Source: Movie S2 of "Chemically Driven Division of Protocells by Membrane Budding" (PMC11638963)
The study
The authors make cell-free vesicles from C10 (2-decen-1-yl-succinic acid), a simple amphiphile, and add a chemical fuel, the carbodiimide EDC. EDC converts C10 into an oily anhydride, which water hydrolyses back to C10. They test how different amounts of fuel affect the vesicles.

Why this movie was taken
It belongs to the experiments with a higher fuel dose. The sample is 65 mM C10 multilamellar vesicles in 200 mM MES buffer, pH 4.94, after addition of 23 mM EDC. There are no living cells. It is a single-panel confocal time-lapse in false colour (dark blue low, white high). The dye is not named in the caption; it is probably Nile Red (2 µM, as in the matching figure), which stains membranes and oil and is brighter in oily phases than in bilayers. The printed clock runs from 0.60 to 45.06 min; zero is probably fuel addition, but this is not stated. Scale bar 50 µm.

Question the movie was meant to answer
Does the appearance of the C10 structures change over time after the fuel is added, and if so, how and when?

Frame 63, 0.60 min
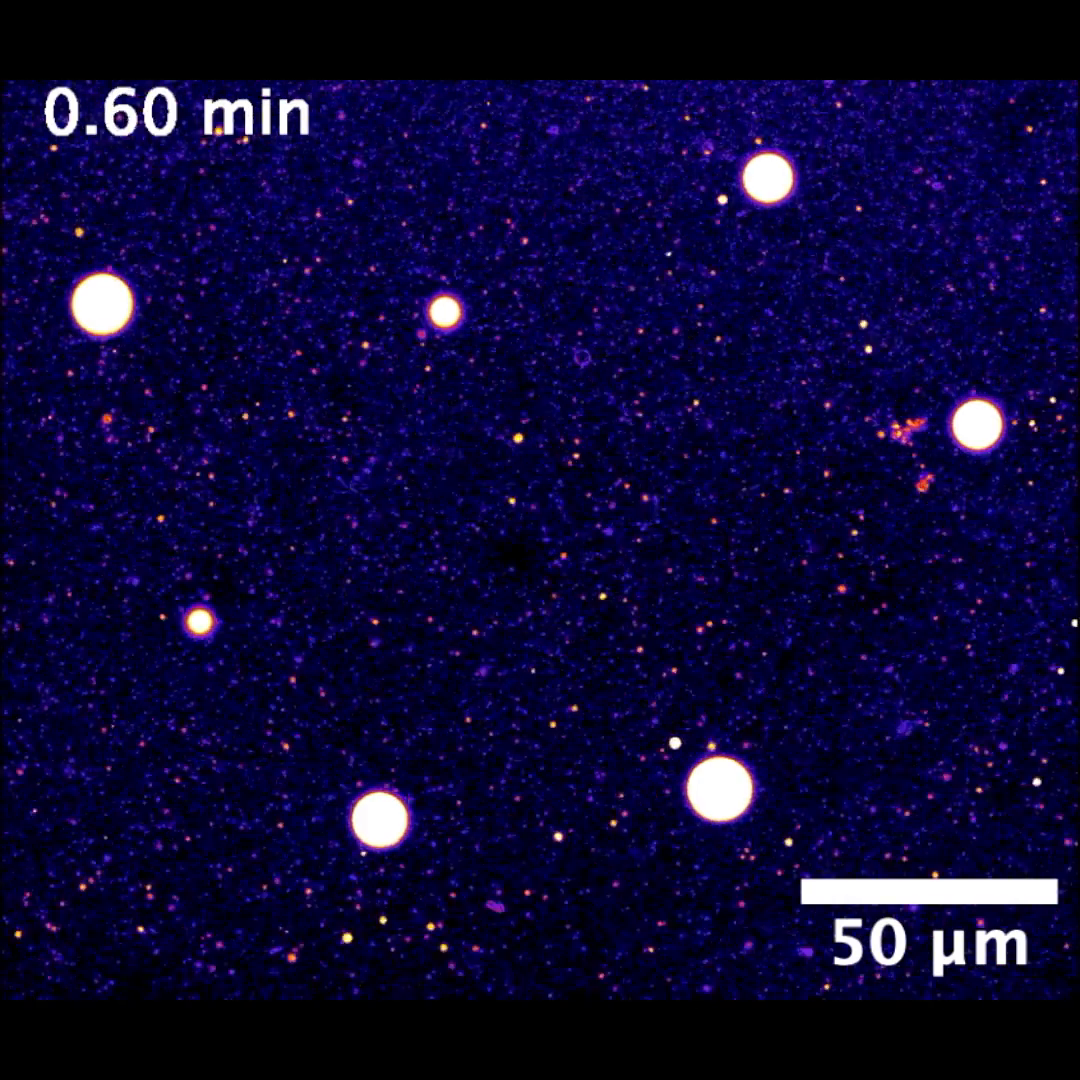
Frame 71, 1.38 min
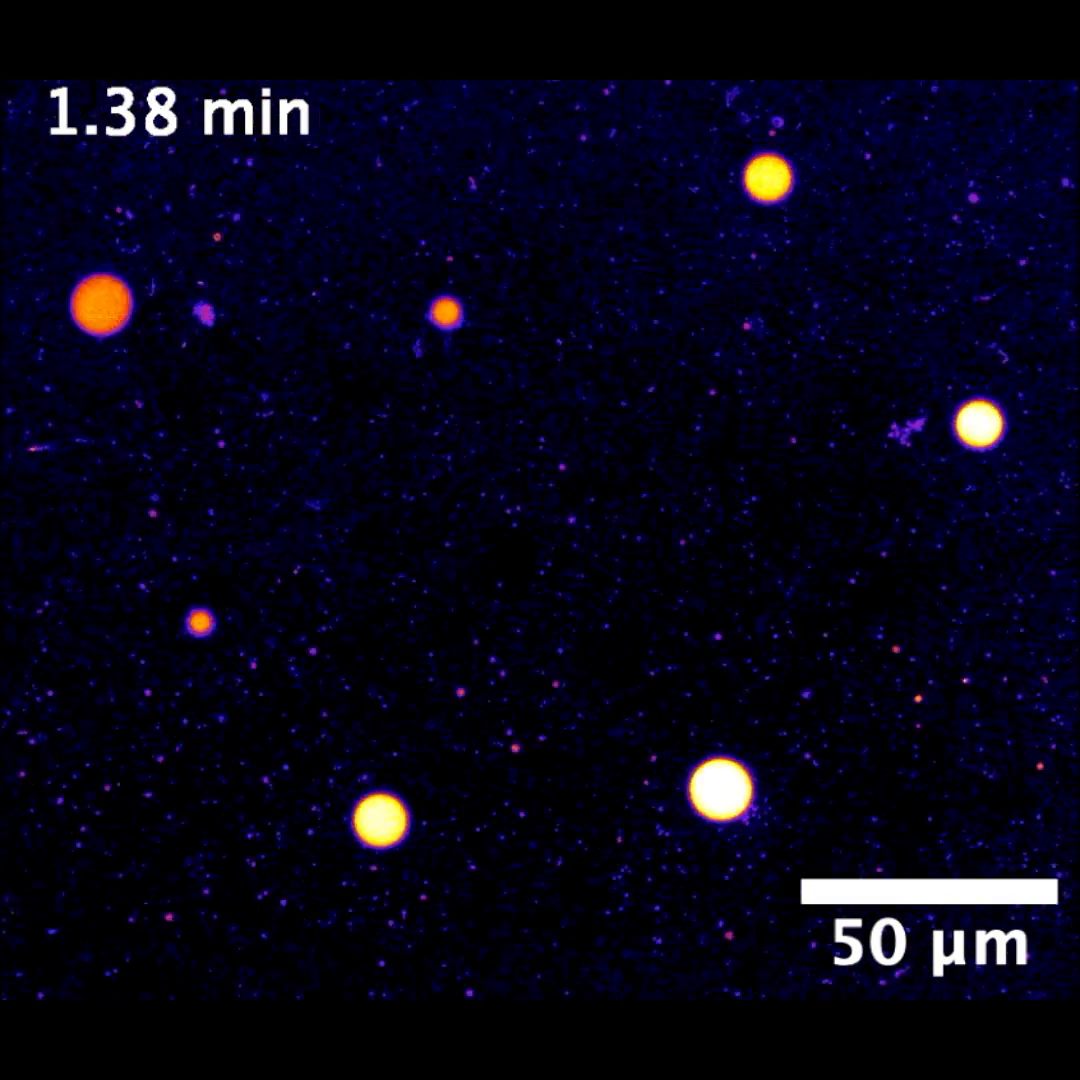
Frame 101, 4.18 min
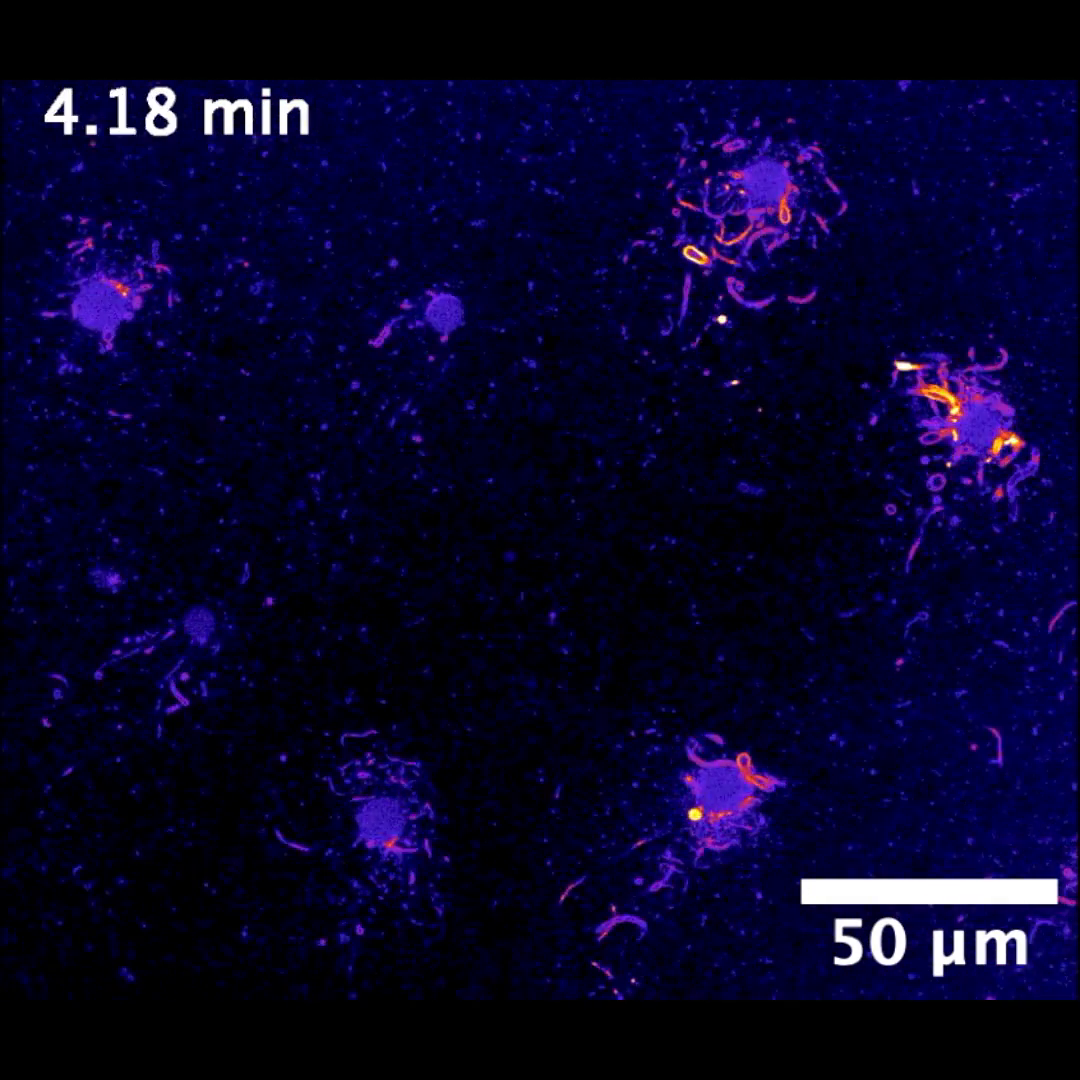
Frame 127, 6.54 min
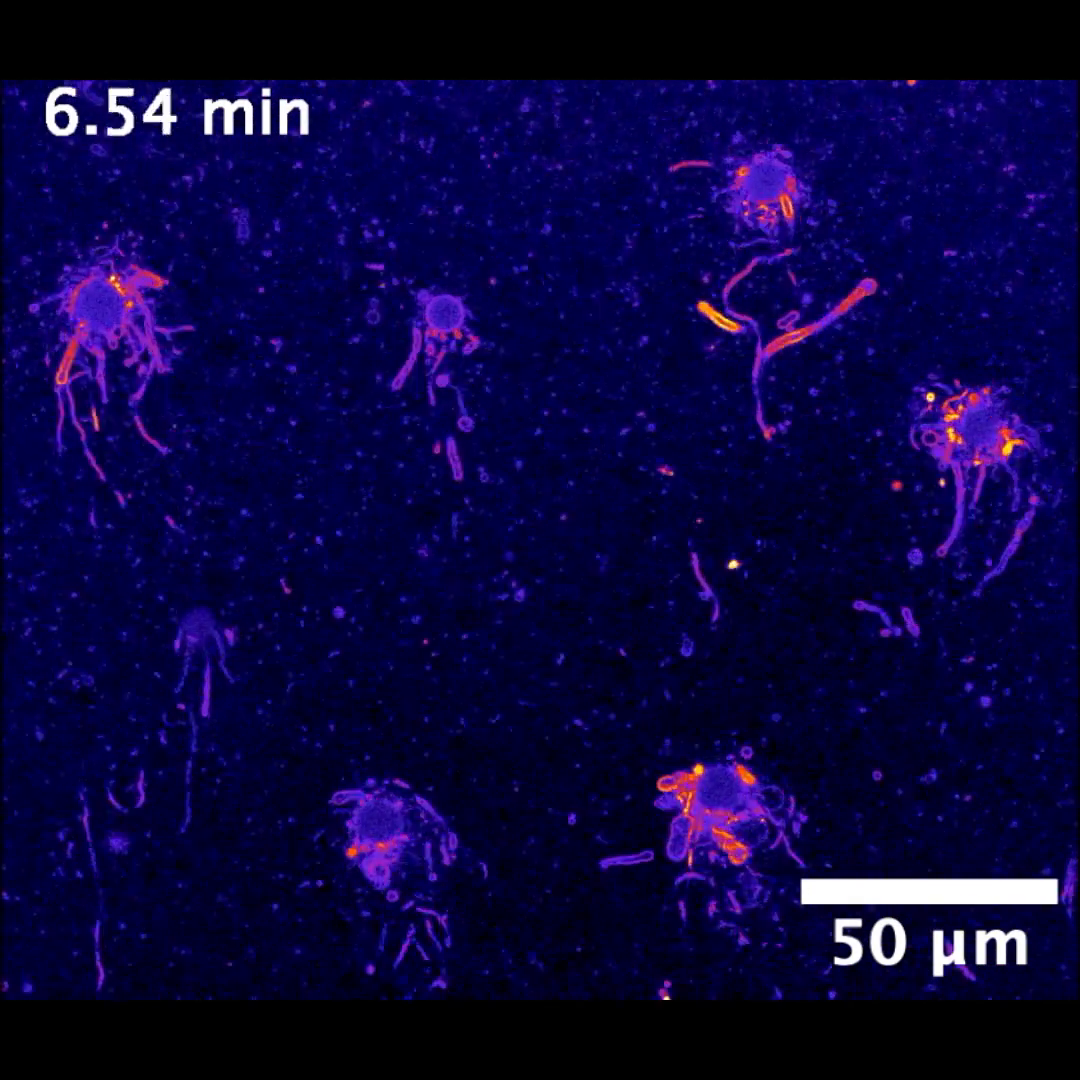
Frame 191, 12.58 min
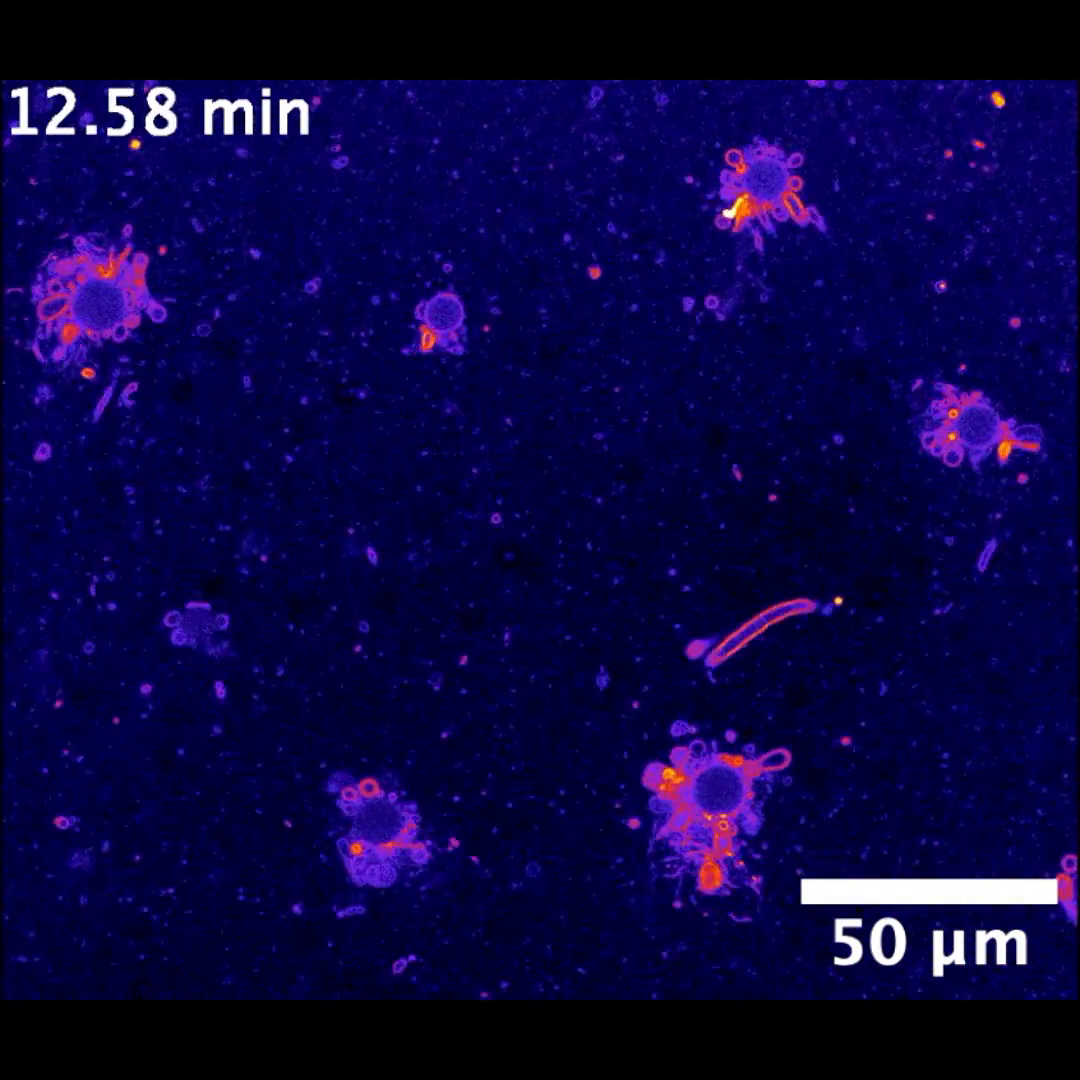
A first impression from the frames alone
One smooth sphere becomes a localized colony of many vesicles, some nested, through a tubular intermediate. Seen: the original spheres pass from smooth bodies to tube coronas, to coats of rings and lobes around a core, and finally to core-free clusters of dozens of separate vesicles at the same sites; the upper left core escapes its coat. Inference: a single fuel pulse may turn one compartment into many offspring of different size and lamellarity, resembling division for a protocell. Flow carries vesicles in and out, so descent of each vesicle is not shown.

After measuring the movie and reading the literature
Fueled oil droplets turn into local vesicle clusters
After a large dose of chemical fuel, stuck droplets sprout membrane tubes, become coated in small vesicles, shrink and disappear, leaving patches of vesicles behind; the source paper already reports this and says it is not division.

Two tests the division reading needs could not be run: descent of each vesicle and inheritance of contents. The movie has one dye, one plane and visible flow.

The observation is real. Seven smooth, saturated spheres, 5 to 13 um wide, sit still at 0.6 min. Tubes appear at all seven by 2.8-4.2 min, then rings and lobes pack around a dimming core. Five of seven cores fall to near background by about 18-20 min and shrink in a clear series; the two smallest give only short or single readings. Loss follows starting size, ending with the largest near 30.5 min. At 27.5 min membrane cover exceeds every one of 25 control spots at six of seven sites, five strongly; the smallest site does not. Two clusters later thin. The upper-left core jumped before it vanished, but escape from its coat is not shown.

The interpretation is only partly supported. The authors' account fits best: fuel makes oily anhydride, and its hydrolysis supplies new amphiphile at the droplet surface, which grows out as membrane. Their kinetics broadly match the core losses, and one large droplet holds ample material. But chemistry was not imaged, and unfuelled vesicles in Fig. S10 also look like smooth filled spheres, so the early smoothness alone does not prove oil. Capture of drifting vesicles may contribute, perhaps most at the smallest site. Division is not shown: the authors say this route 'is clearly not division', and at 65 mM fuel encapsulated DNA is lost.

There is no independent repeat. Movie S1 and Fig. 1A show the lower-right sphere of this same recording. At 10 mM fuel, S3 and S5 show mothers that stay largely intact, with a few buds and no such cluster.

It is not new. The text describes the sequence, Fig. S9 prints this field at six times and Scheme 1B draws it. Budding of daughters from fatty-acid droplets was reported earlier with heating and cooling (PMC8607435).

One loose end: cores lose dye before volume and the largest re-brightens as it shrinks, while bulk anhydride is already low. It is printed but not discussed in the text I read. Bleaching, dye depletion and out-of-focus light remain possible; bright-field imaging with a second dye would decide.

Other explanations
1. Capture of drifting vesicles on a sticky residue. For: clear flow, arriving vesicles and drops, single dye; L falls to 1.2% cover and later rises, so part of its cluster could be captured. Against: tubes start at the spheres and cover at five sites far exceeds controls; but controls lack a sticky object, so they do not exclude capture. The decisive two-dye test was not done. About 0.12 as main source.
2. True division with inheritance. Against: the parent is consumed; the authors say the high-fuel route 'is clearly not division'; at 65 mM EDC encapsulated DNA is lost (Fig. S20). Not tested at 23 mM. About 0.02.
3. Focus, bleaching or display artefact. May explain dimming or UL's last frames, but not tubes, size-ordered shrinkage and new rings together. About 0.01 for the whole sequence.
4. Spheres are still multilamellar vesicles at frame 63. For: saturation hides structure, and unfuelled vesicles look similar. Against: lumenless saturation and the paper's account. This changes the name of the parent, not the sequence; about 0.1.

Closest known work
PMC11638963 (source; opened): same field, sequence and mechanism. Nothing in the main finding is left as new; only the undiscussed dye-poor core and size order remain.
PMC8607435 (opened in passages): fatty acid vesicles collapse to droplets on heating, and membrane budding from droplets on cooling gives daughter vesicles, with content released and partly re-encapsulated. Same vesicle-droplet-vesicle route; heat and pH instead of fuel.
PMC10582082 (not opened; abstract start): fuelled active droplets become liquid shells; a lead only.
PMC13365509 (not opened; abstract start): lipids on micrometeorites form compartments through nanotubes; no oil droplet.

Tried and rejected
First intensity script returned nothing; redone. Gradient radius in a check too noisy; replaced by thresholded discs. Apparent core growth at frames 225-255 is a fixed-threshold effect. S1 rejected as a replicate. 'Core darker than background' rejected. Area counts in a check replaced by site-versus-control cover, which showed that L does not exceed the best control at frame 351. An earlier end time of about 29 min for BR was corrected to about 30.5 min. 'Smooth, so already oil' weakened after Fig. S10. Movies S4 and S6 were not opened.

